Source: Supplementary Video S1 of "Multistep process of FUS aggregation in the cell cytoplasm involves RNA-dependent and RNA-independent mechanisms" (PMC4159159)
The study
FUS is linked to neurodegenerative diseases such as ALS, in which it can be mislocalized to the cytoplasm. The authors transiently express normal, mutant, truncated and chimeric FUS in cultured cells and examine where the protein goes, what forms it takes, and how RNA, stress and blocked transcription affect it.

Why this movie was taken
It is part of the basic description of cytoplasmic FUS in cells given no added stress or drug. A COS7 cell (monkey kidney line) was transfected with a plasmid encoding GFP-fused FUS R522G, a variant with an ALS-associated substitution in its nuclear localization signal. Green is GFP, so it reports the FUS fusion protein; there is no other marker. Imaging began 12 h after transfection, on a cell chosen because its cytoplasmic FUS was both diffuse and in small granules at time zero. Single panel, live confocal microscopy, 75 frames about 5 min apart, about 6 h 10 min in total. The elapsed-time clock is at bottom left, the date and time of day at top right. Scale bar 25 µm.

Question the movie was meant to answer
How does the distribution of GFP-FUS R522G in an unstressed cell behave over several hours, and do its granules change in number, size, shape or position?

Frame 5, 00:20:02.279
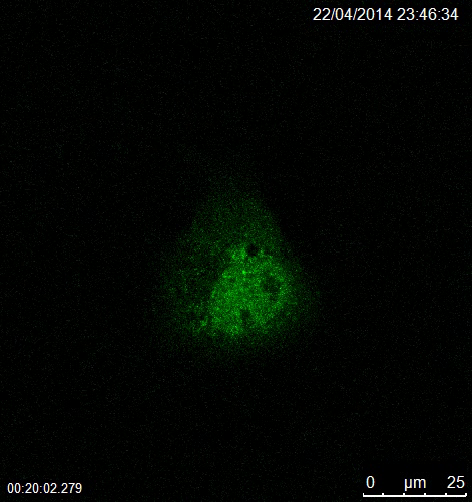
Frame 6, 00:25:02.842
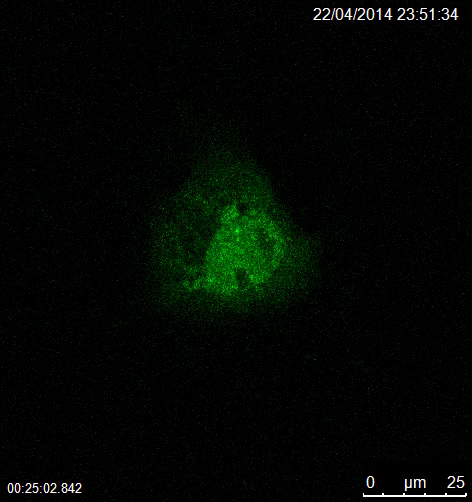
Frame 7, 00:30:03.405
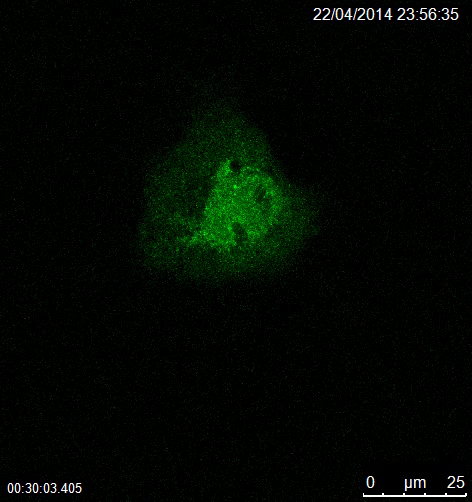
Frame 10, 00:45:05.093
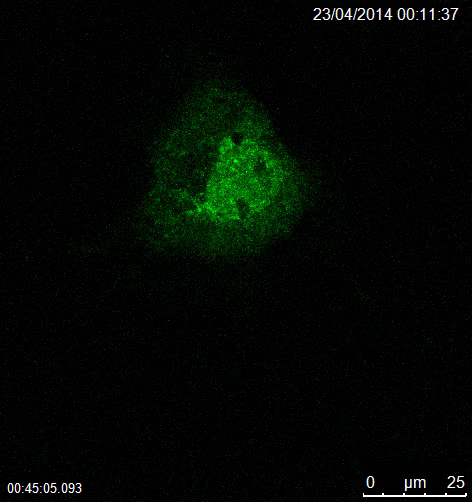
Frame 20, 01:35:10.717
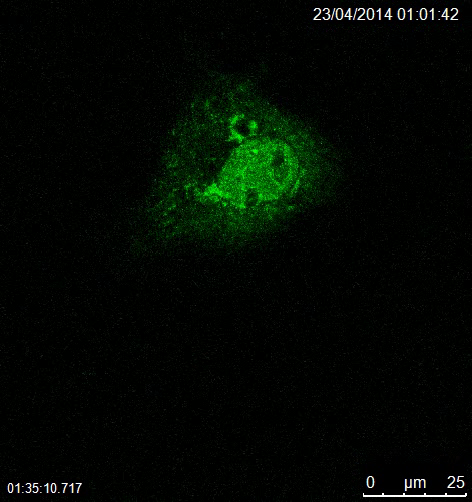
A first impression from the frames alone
A long-lived FUS-excluding compartment precedes the clusters, holds them at its edges and lies in a nuclear bay. Seen: a dim region beside the nucleus is present before strong clustering, becomes sharp by about frames 32-47 and narrows later. Both clusters stay on its rim without merging, even as their separation falls from about 12 to 8 µm, and specks line it late on. The nuclear flank is often concave there, and in the last frames the clusters move with the zone more than with the nucleus. Established: the juxtanuclear region commonly holds centrosome, Golgi and recycling endosomes, and aggresomes collect near the centrosome. Inference: this looks unlike a classic aggresome because FUS stops at the border and does not fill the centre. Packed membranes, an intermediate-filament cage or a large vacuolar compartment could exclude it.

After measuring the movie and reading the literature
Protein clumps beside an empty zone near nucleus
In one living cell, a disease-linked protein stays scarce in a patch next to the nucleus, possibly the cell's Golgi region, and its two growing clumps end up close to either side of that patch without joining.

What cannot be tested comes first: there are no organelle markers, no depth images and no drug that scatters organelles, and the one available test of the zone holding the clusters, step-to-step coupling of spacing with zone size, was negative (r=-0.09).

The patch itself is real in this cell. From about frame 8 it is dimmer than at least 98% of cytoplasmic spots at the same distance from the nucleus; at frames 2 and 5 it is not distinguishable. It precedes the compact clusters of frames 26-30, but faint accumulation at their future sites is visible by frames 8-13. Its brightness rises only modestly while the cytoplasm nearly doubles, so much of the sharpening is FUS rising around it.

The clusters were not on its rim from the start. One formed round a separate round hole, the other at a corner of the nucleus; by about frames 38-50 both lay within 1-2 µm of its edge. Their spacing fell from 15.5 to 8.1 µm and the line between them stayed dark. In frames 66-74 zone and clusters moved one way and the nucleus slightly the other, but this is one short episode. Earlier, the lower-left cluster followed the zone no better, or worse, than the nucleus. The nuclear bay is flat at frames 26-37, reaches 1.6-1.9 µm only late, and is no deeper than notches elsewhere. I withdraw my count of specks inside the zone because the mask excluded them by definition; faint specks can be seen at or within its edge late.

Elsewhere, one S2 cell has a similar zone throughout, a second is uncertain, and none of three S3 cells has a clear one. So 2 of 6 cells are secure, 3 at most, and paired docking is 1 of 6.

The simplest reading is the organelle-packed cell centre. A ribosome-excluding zone round the Golgi is known, and FUS granules could plausibly be kept out too (inference). A classic COS-7 aggresome fills the centrosome region, which does not fit. A vacuole, thin cytoplasm or a filament cage is not excluded. Spacing follows zone size and cell area almost equally (r=0.97, 0.94), although cell shrinkage alone is too small.

The source paper reports merging into one or two aggregates and cites this movie; I found no mention of the zone in the passages read, though Fig. 5A shows one. Several figures and the image of Fig. S1B were not seen. What remains is a confirmed, probably ordinary exclusion and a single-cell hint of docking.

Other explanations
1. Large or merged vacuole (~15%). For: a separate round dark hole exists; the S2 zones are nearly empty. Against: irregular early outline; S1 zone stays at 18-33 vs ~2 background, though out-of-focus light could supply that. Not excluded.
2. Thin or out-of-plane cytoplasm (~15%). For: single plane, refocusing at f1-8, S2 upper spot outside the cell mask at f10. Against: enclosed and beside the nucleus in S1 and S2 lower cell. Not excluded.
3. Intermediate-filament cage (~10%). For: COS-7 aggresomes collapse vimentin (PMC1090566). Against: there the fusion protein fills the centre. Not testable.
4. Classic aggresome at the centrosome. For: clusters converge on the cell-centre region. Against: they flank rather than fill the zone; the paper's centrosomal R522G structures are after actinomycin D. Unlikely.
5. Whole-cell contraction explains the approach. For: spacing follows cell area, r=0.94. Against: spacing falls 48%, cell area 21% (about 11% in length). Contributes, not sufficient.
6. Clusters ride with nucleus or cytoplasm, not the zone. For: f27-45 and f57-66 motion of lower-left. Against: f66-74 only. Open.
7. Bleaching, saturation, compression: rejected; at most 41 saturated pixels per frame, signal rises.

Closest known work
Nearest opened: PMC7589415, a zone encasing the Golgi that excludes ribosomes. Same: RNA-protein particles kept out of a Golgi region. Differs: no FUS, no aggregates at the edge; and the S1 zone is not shown to be Golgi.
PMC1090566 (opened): live COS-7 GFP-fusion aggresomes round the centrosome, vimentin collapse. Same: cell line, perinuclear gathering. Differs: one central mass, not two beside an empty zone.
PMC7290758 (opened): compact Golgi typical of G1, redistributing later. Same: compartment changing shape over hours. Differs: no aggregates.
PMC3216988 (abstract only): stress granules coalesce near the nucleus, microtubule-dependent.
PMC4159159 (opened): source paper.
Left as new: two mutant-FUS aggregates coming to lie at the edge of a FUS-poor juxtanuclear zone, in 1 cell.

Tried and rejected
Hand-seeded probe fell on the nucleus at f2-17; reseeded with matched controls. Nuclear masks joined to clusters gave false bays of 2.8-3.8 µm; redone. Count of bright pixels inside the zone is circular; withdrawn. Frame-to-frame coupling of zone size and spacing: none (r=-0.09; detrended 0.43 not trusted). 'Zone carries the clusters' as a general statement: rejected, holds only for f66-74 and better for the upper cluster. Alignment script failed once, redone. Searches for Golgi and stress-granule exclusion gave only general Golgi papers.

